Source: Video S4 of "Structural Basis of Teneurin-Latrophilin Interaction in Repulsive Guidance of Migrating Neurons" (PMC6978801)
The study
The authors study how the cell-surface receptor Latrophilin binds Teneurin and FLRT proteins, make mutants that block individual interactions, and test what these interactions do in young cortical neurons of the mouse embryo.

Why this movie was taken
It is a live stripe assay, in two parts separated by title cards: first GFP+ cortical neurons, then GFP+ cortical axons. Mouse embryos were electroporated at E13.5 with pCAG-IRES-GFP, which labels some cells; cortical explants were placed on stripes at E15.5. Red stripes carry the Lphn1 protein (with Alexa594 antibody); the stripes between them carry Lphn1 TL-FL, a double mutant designed not to bind Teneurins or FLRTs. All surfaces also have laminin. Matrices used to make the stripes have 90 µm width. In the frame seen with two panels, the left is a greyscale transmitted-light view with the red stripes overlaid, and the right appears to be the GFP signal (yellow) in a colour map with the stripes. Images every 10 min, starting after 2 h in culture; the printed clock appears to be h:min. No scale bar seen.

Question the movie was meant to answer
How do the cell bodies, small neurites and axons of cortical neurons behave when they meet stripes of Lphn1 or of the mutant?

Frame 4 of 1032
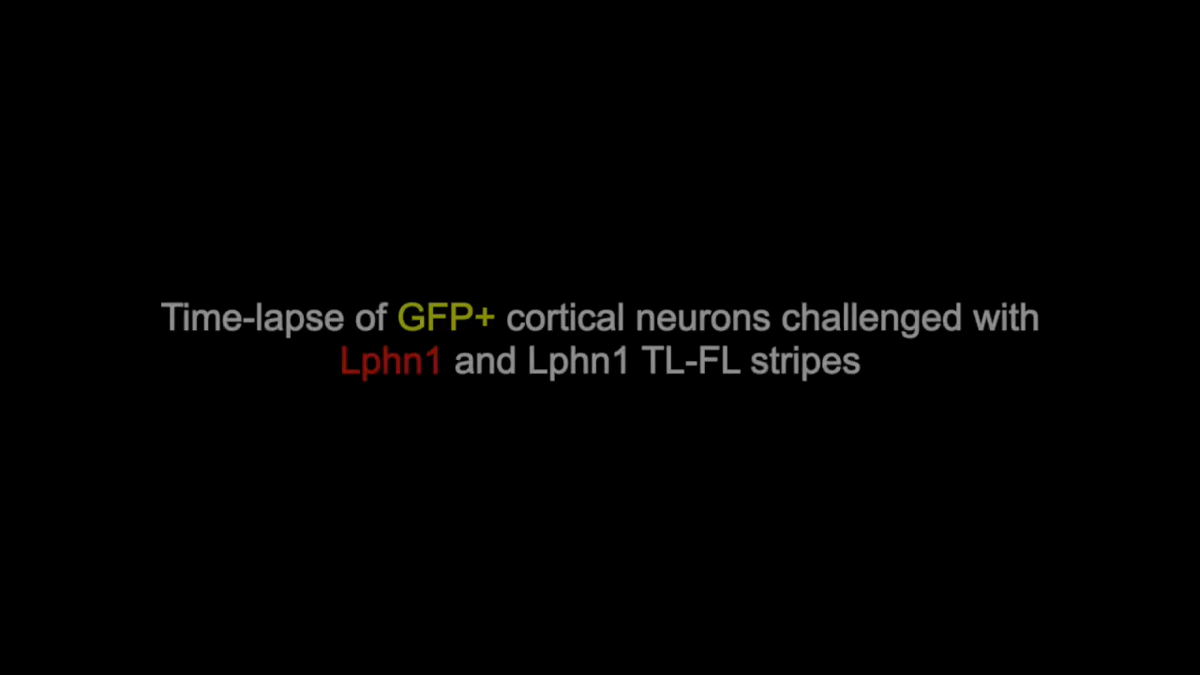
Young cortical neurons read their surroundings through surface receptors, and this assay asks how they read Latrophilin-1. The cells come from embryonic mouse cortex, where new neurons migrate outward from the germinal zones and send out axons. Electroporation at E13.5 labels progenitors and the neurons they produce, so by E15.5 GFP should fill the cell bodies, neurites and axons of a scattered subset.

Lphn1 is an adhesion GPCR. From other work, its lectin domain binds Teneurins and its olfactomedin domain binds FLRTs, and developing cortical neurons express members of both families. On the stripes, Lphn1 protein is the ligand, so any response must come from receptors on the neurons. Laminin throughout supports integrin-based adhesion and outgrowth, and the Lphn1 TL-FL stripes offer nearly the same protein without the two binding activities. A preference for one stripe would therefore point to Teneurin and FLRT binding rather than to protein coating in general. Steering would probably work through local changes in actin and adhesion at the neurite tips, producing attraction, repulsion or pausing.

No cells are visible yet: the title card announces the neuron part, so their starting positions and any preference remain unknown.

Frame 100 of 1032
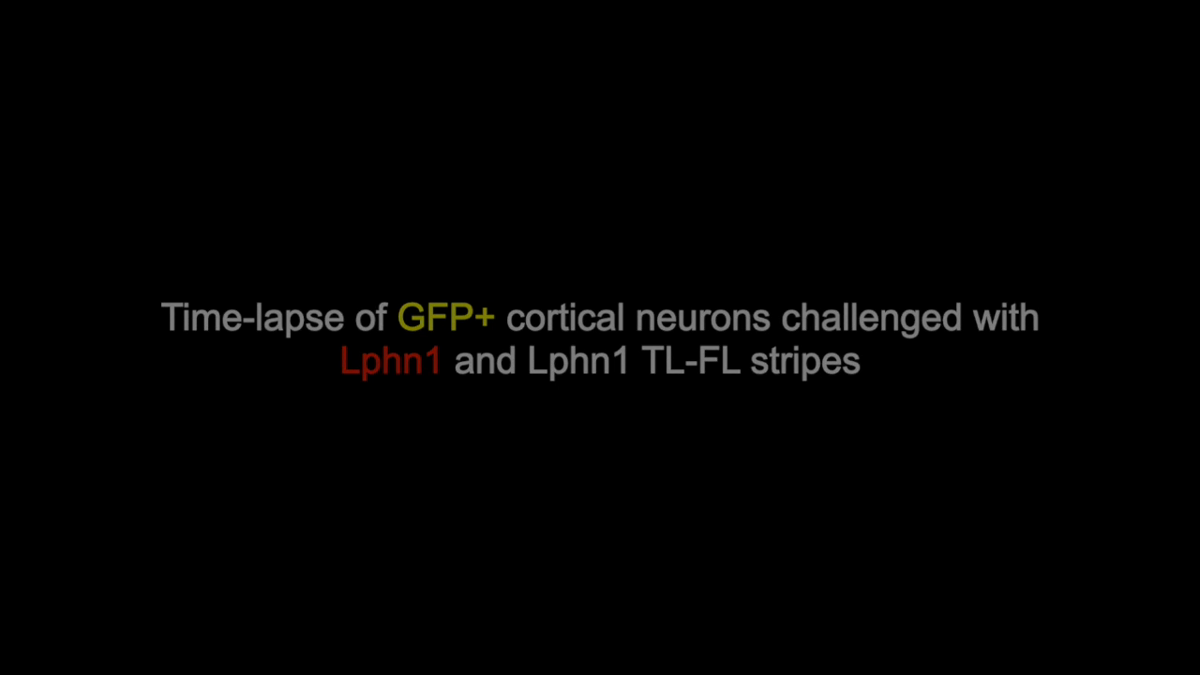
The neurons have still not come into view: the title card for the cell-body part stays up and is only now fading, so this interval says nothing about how they respond to Lphn1. No culture time can be read from it either.

When the cells appear, the useful comparison will be how each one behaves at a stripe border. A neuron that is repelled should probe the Lphn1 with its small neurites, withdraw them, and keep its soma on the mutant stripe. One that is attracted should stabilise the neurites that reach Lphn1 and pull its soma after them. Neurons that cannot tell the two apart should cross freely. Because imaging starts after 2 h in culture, some cells may already have settled on one stripe, so their first positions could reflect either early sorting or simply where they landed.

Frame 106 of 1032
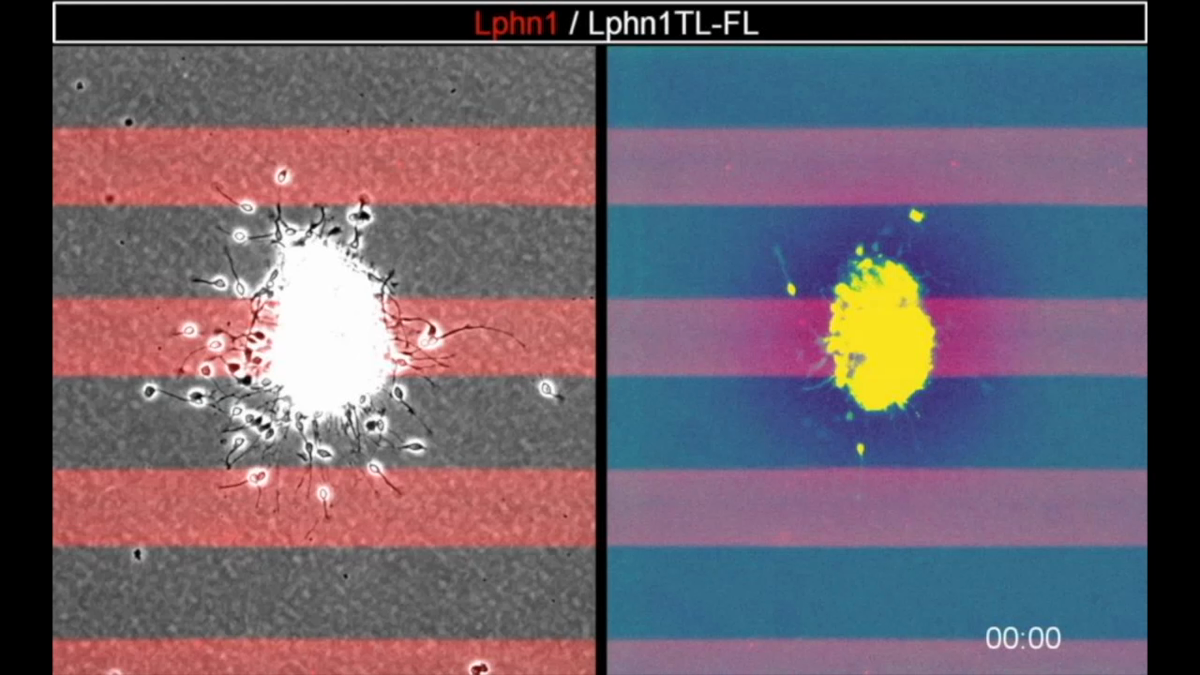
The explant has begun releasing young neurons in all directions, and at 00:00 (2 h in culture) they occupy both substrates. Many have a teardrop soma with one dominant process, often pointing away from the explant. This is the shape of migrating neurons, whose leading process probes and grips the laminin while the nucleus and soma are pulled along behind. Cells lying farthest out may instead have been shed at plating.

The explant straddles an Lphn1 stripe and the mutant stripes on either side, so emerging cells meet both proteins. Below it, several processes extend from the mutant stripe onto Lphn1, and on one flank a long process runs outward along Lphn1. Lphn1 is therefore not an absolute barrier. The three clearest GFP+ cells outside the explant sit on mutant stripes, close to borders, but they are too few, and this single time point cannot separate sorting from where each cell exited. What their processes do next at those borders will be more telling.

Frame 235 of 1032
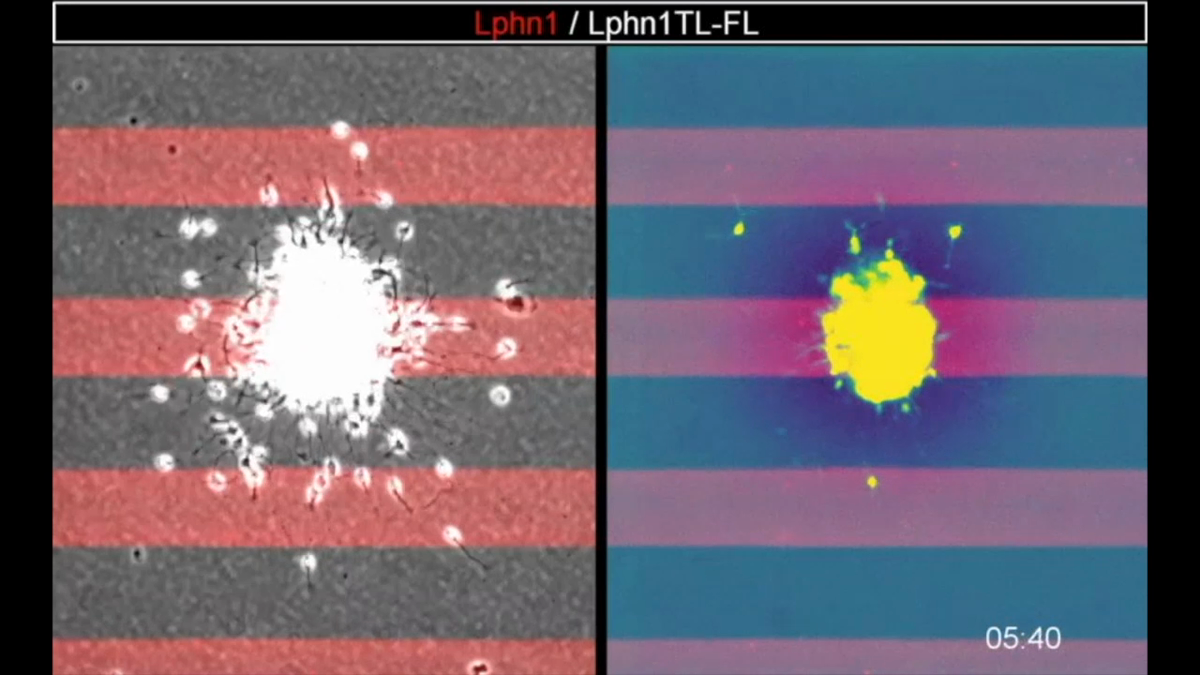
The neurons migrate outward over both proteins, so neither border acts as a wall. Below the explant, one neuron crosses the rest of the Lphn1 stripe and enters the next mutant stripe by 05:40, averaging roughly 13 µm/h if the stripes are near 90 µm wide. On the right flank, one soma travels along Lphn1 and then stalls, while another sends a process diagonally across the border and follows it onto the mutant. This process-first order suits nucleokinesis, probably with microtubule motors and actomyosin moving the nucleus behind a gripping leading process.

Neurites give mixed signs of local sensing. The upper-right GFP+ neuron extends a process whose tip touches the Lphn1 border near 02:00; by 02:40 the process lies over the mutant instead, and the soma shifts sideways without entering. The lower GFP+ neuron does the opposite: its soma follows a process into Lphn1 by about 01:50, then lingers within some 30 µm of the border. Above, a neuron crosses Lphn1 but slows at its far edge, and the upper-left GFP+ neuron stays on the mutant. Weak repulsion, weak attraction or ordinary stop-and-go migration could all explain this mixture.

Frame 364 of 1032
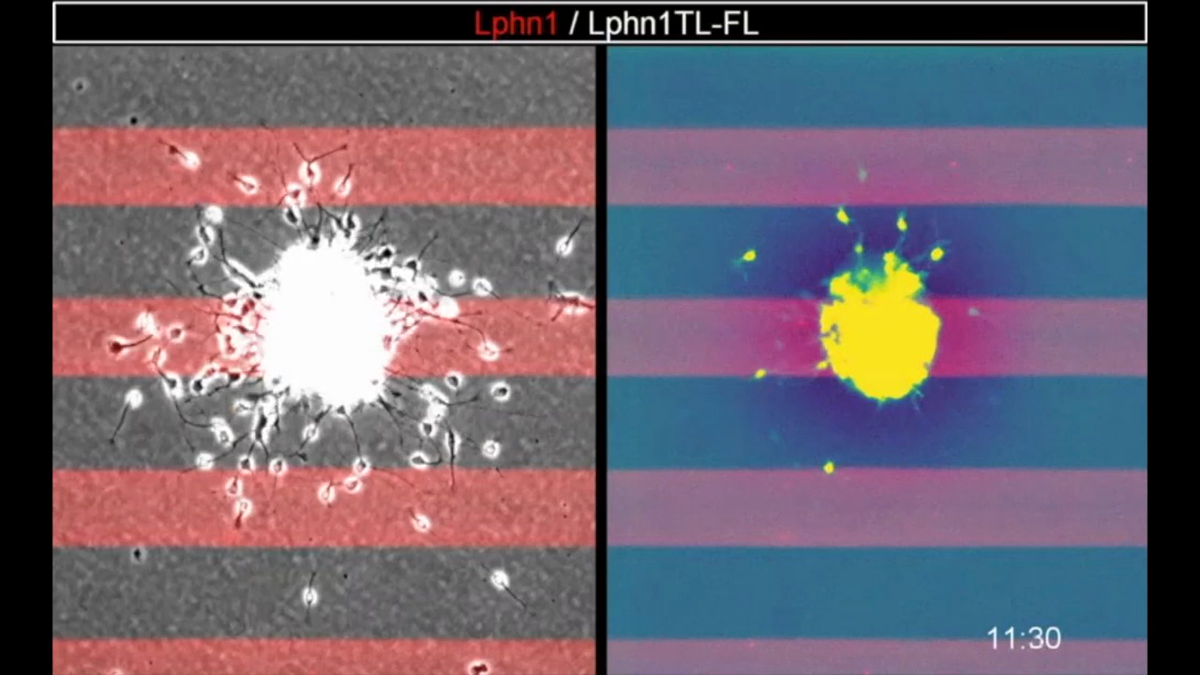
Small neurites now test Lphn1 and withdraw while their somata stay on the mutant, which favours weak repulsion. The clearest case is a GFP+ neuron above the explant. By 08:40 its leading process reaches some 55 µm into Lphn1, but by 09:20 only a stub remains there; the soma stops about 15 µm short of the border and sends a new process along the mutant. The lower GFP+ neuron, which had lingered inside Lphn1, backs to the border by about 08:30 and shifts sideways along it, and by 11:30 several somata line the mutant side. Teneurin or FLRT binding to Lphn1 probably weakens traction at one tip, letting a neurite on the mutant lead.

Turning back is not specific to Lphn1, though. The somata at the far edge of the upper Lphn1 stripe retreat across it rather than move onto the mutant. In the lower stripe one unlabelled neuron follows its leading process out onto the next mutant, but another reaches the far edge near 10:00 and then backs roughly 20 µm into Lphn1. Spontaneous reversals, or a pull along trailing processes, therefore remain possible.

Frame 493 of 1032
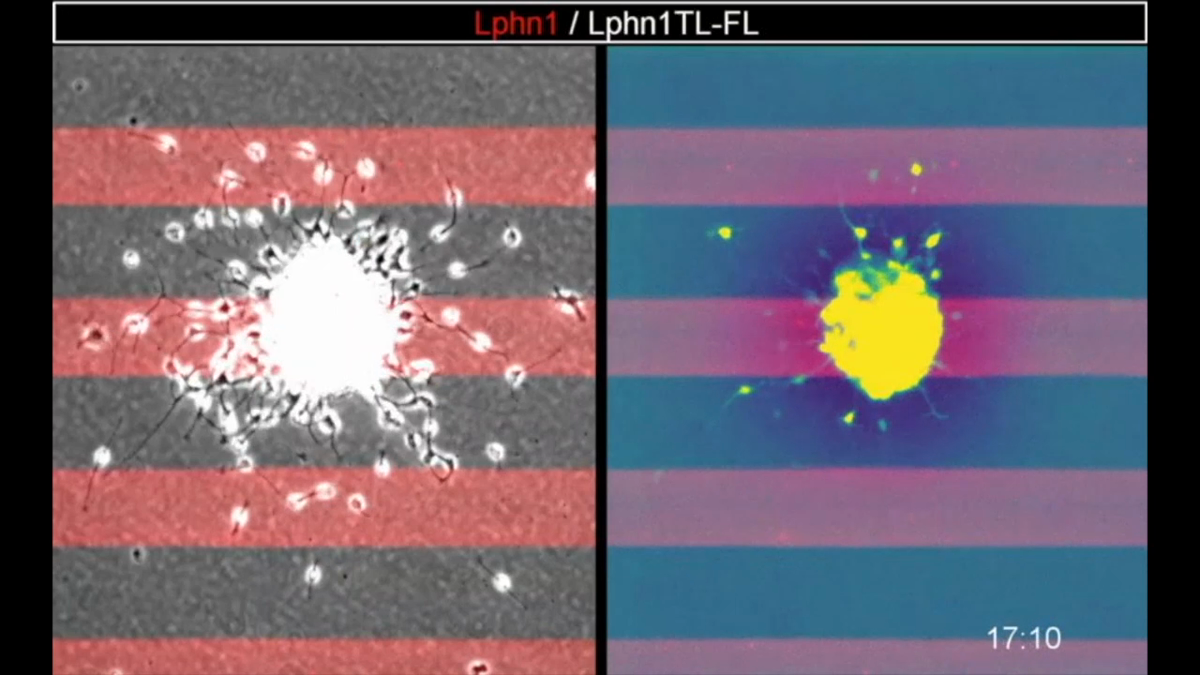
Some neurons draw away from Lphn1 while another enters it, so any bias is permissive. The lower GFP+ neuron, at the border until about 13:50, moves back towards the explant and lies roughly mid-stripe on the mutant by 17:00. Contact with Lphn1 has probably favoured a leading neurite on the opposite side, although a pull from neurites anchored near the explant is also possible. On the left flank, another GFP+ neuron shifts from the border of the central Lphn1 stripe onto the mutant. Above the explant, a waiting GFP+ neuron again extends a process into Lphn1 and withdraws it, and several somata line the mutant side.

A newly emerged GFP+ neuron does the reverse. Its process reaches Lphn1 first, and its soma then moves roughly 50 µm in 30 min, entering by 15:50. It comes within about 15 µm of the far border at 16:50, then backs some 25 µm into Lphn1. The unlabelled neuron that had turned back in the lower Lphn1 stripe also recrosses it to the inner border. Turning thus happens facing the mutant too. Cells may differ in Teneurin or FLRT levels, or reverse spontaneously.

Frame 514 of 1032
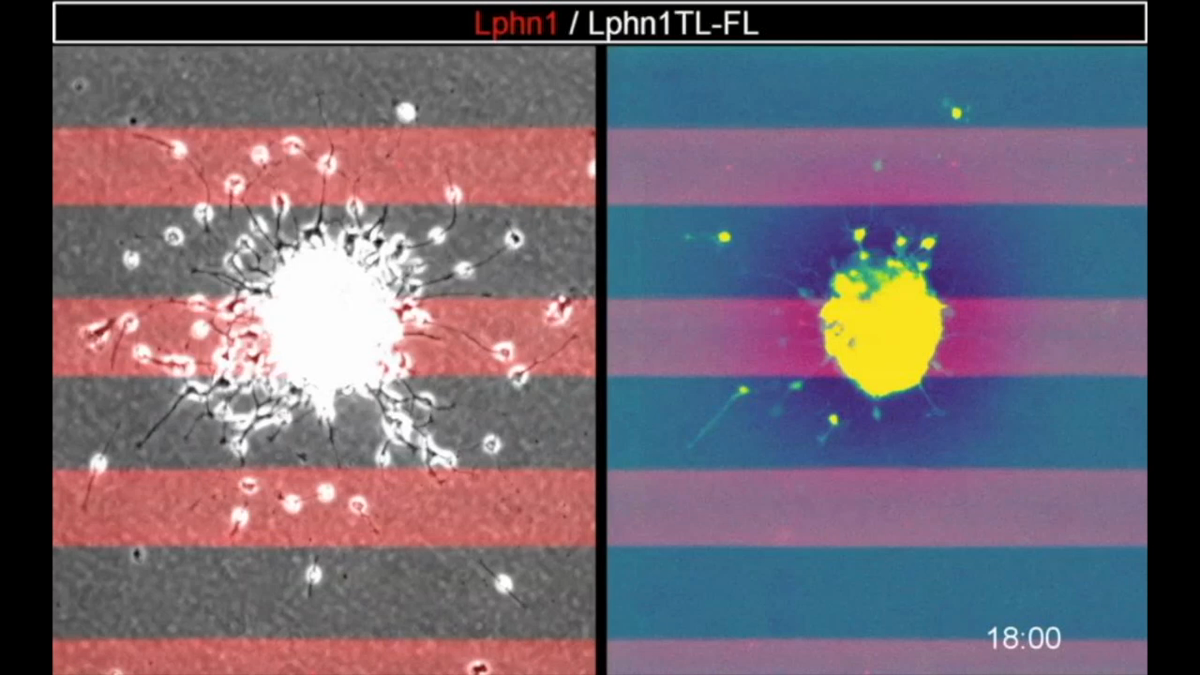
The clearest event is an escape from Lphn1. The GFP+ neuron that had entered the upper Lphn1 stripe shifts sideways and pauses, then elongates by 17:40 with its leading process pointing to the far border. Its soma reaches that border by 17:50 and lies on the next mutant stripe by 18:00, with a small GFP+ remnant, probably of its trailing process, left where it had paused. Covering roughly 55 µm in 30 min, this is a burst of soma translocation, probably driven by actomyosin behind a process gripping the mutant. The same soma had moved at a similar pace when entering Lphn1, so the burst need not mean release from an unfavourable substrate; continued outward dispersal would also do.

Neurites give modest support for avoidance. The lower-left GFP+ neuron's long process, which had reached the Lphn1 border, now ends about 15–25 µm short of it, as expected if its tip lost adhesion and withdrew. The upper-left GFP+ neuron extends a process along its mutant stripe. Yet an unlabelled soma waiting at the lower border enters Lphn1, and another settles at that border behind a process it keeps inside Lphn1.

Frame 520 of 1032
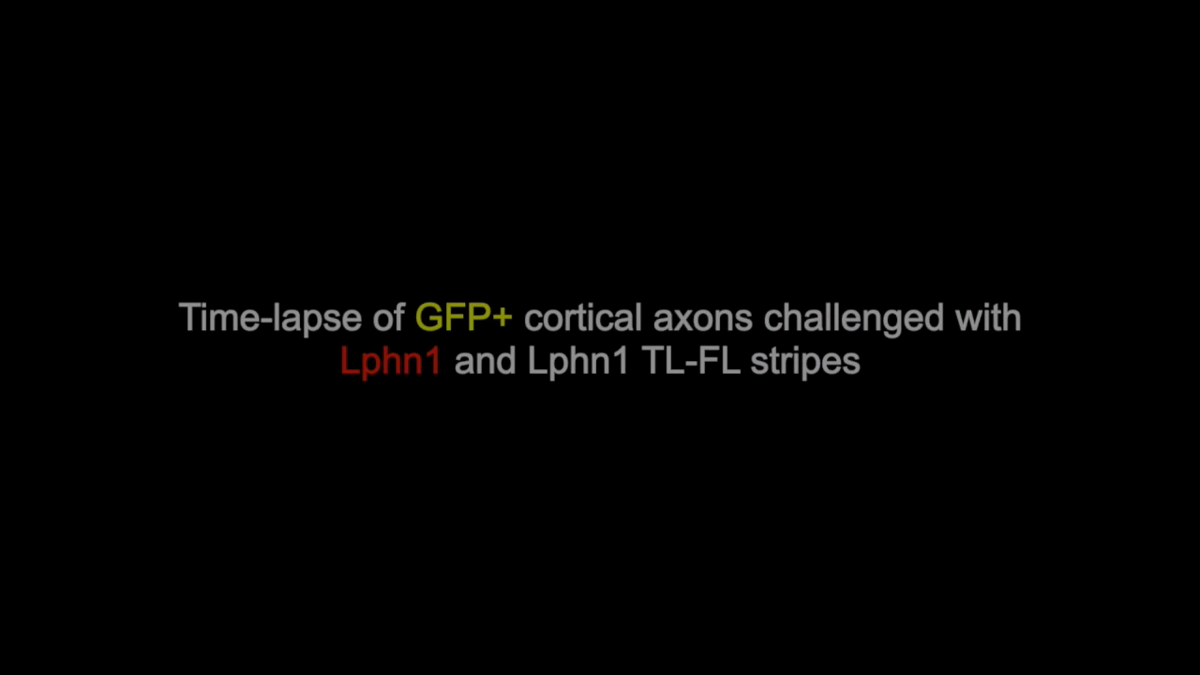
The dispersal ends with neurons mildly biased against settling on Lphn1 but still able to occupy it. By 18:10, the GFP+ neuron that escaped the upper Lphn1 stripe has moved slightly farther into the mutant, so its burst of soma movement is tapering rather than reversing. The other bright GFP+ neurons clear of the explant also lie on mutant stripes, but a faintly labelled one and many unlabelled somata remain on Lphn1. Around the explant, somata have been only about a fifth sparser per area on Lphn1 than on the mutant, with no progressive sorting. Weak repulsion through Teneurins and FLRTs fits this pattern, though one explant cannot establish so small a preference.

The title card now turns to axons, which may respond differently. A migrating neuron must choose a traction site and move its nucleus there, so losing grip at one small neurite could redirect the whole cell. An axon's growth cone advances without carrying the soma, and its receptors or signalling may differ. Equally frequent crossings of both borders would suggest that axons are less sensitive; turning or collapse at Lphn1 would suggest a shared response.

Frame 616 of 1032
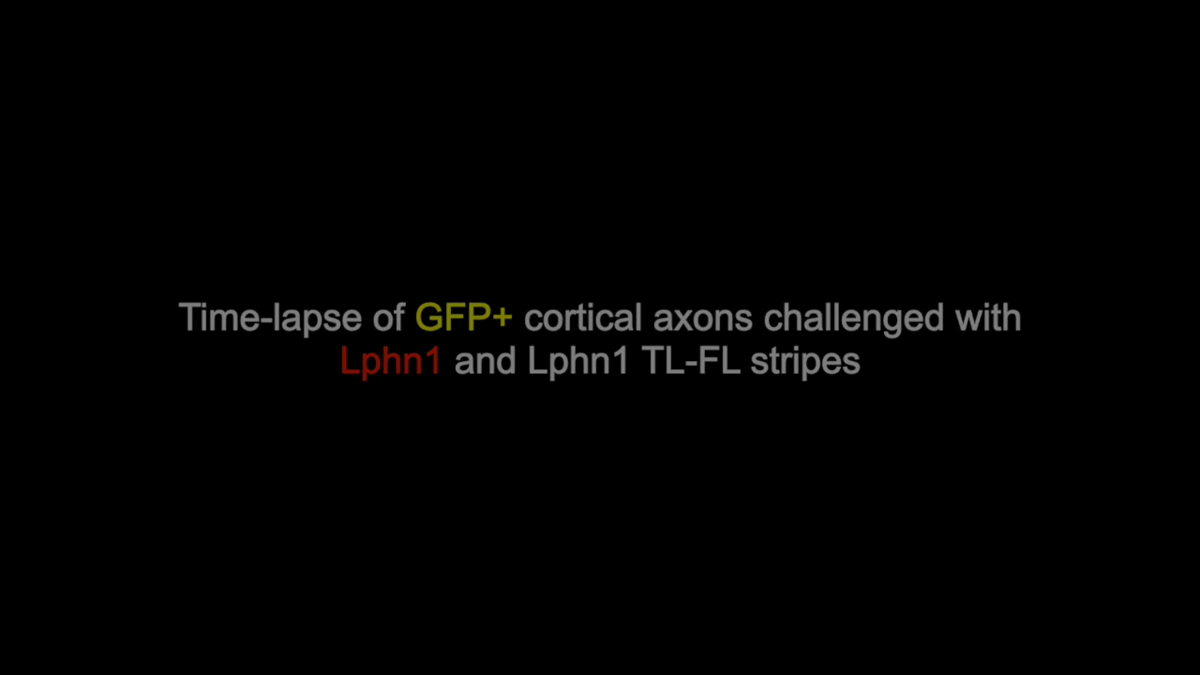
The axons have not yet come into view: the title card for this part stays up until it begins to fade, so this interval tells us nothing about how they respond to Lphn1.

When they appear, the growth cone and the shaft behind it should be read separately. The growth cone samples the substrate with filopodia, so a halt, turn or withdrawal at a border would be the direct sign that it senses Lphn1. The shaft can stay in place after the tip has moved on, so an axon lying across a stripe shows only that its tip once crossed. Axons may also grow along one another, in which case a follower could cross Lphn1 without relying on the substrate. Lone GFP+ axons meeting borders head-on will be the best test, and entries into Lphn1 need comparing with exits, because outward growth alone produces both.

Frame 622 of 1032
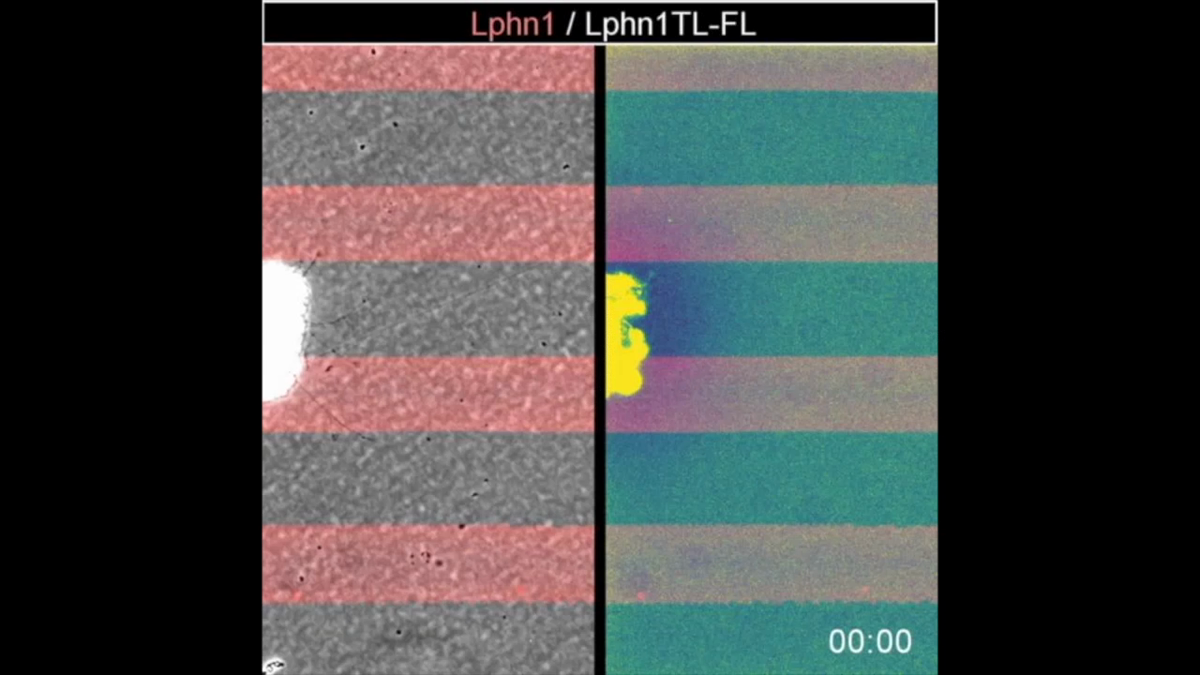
The explant has begun sending out processes, and at least one tip has already crossed Lphn1. At 00:00 (2 h in culture) the explant sits mainly on a mutant stripe and the Lphn1 stripe below it, so emerging axons start on both proteins. From its lower flank a thin process runs diagonally across Lphn1 and ends just inside the next mutant stripe. It is roughly 90 µm long if the stripe period is near 180 µm, so about 45 µm/h if it grew entirely since plating, plausible for a growth cone pulling on laminin through integrins and actin. A shorter process extends over the mutant, and another at the upper corner reaches the Lphn1 border.

Lphn1 therefore does not absolutely block outgrowth, but one crossing that began on Lphn1 cannot show indifference. GFP fills many cells within the explant, while no GFP+ axon is clearly visible outside it, so these pioneers are probably unlabelled or too faint to detect.

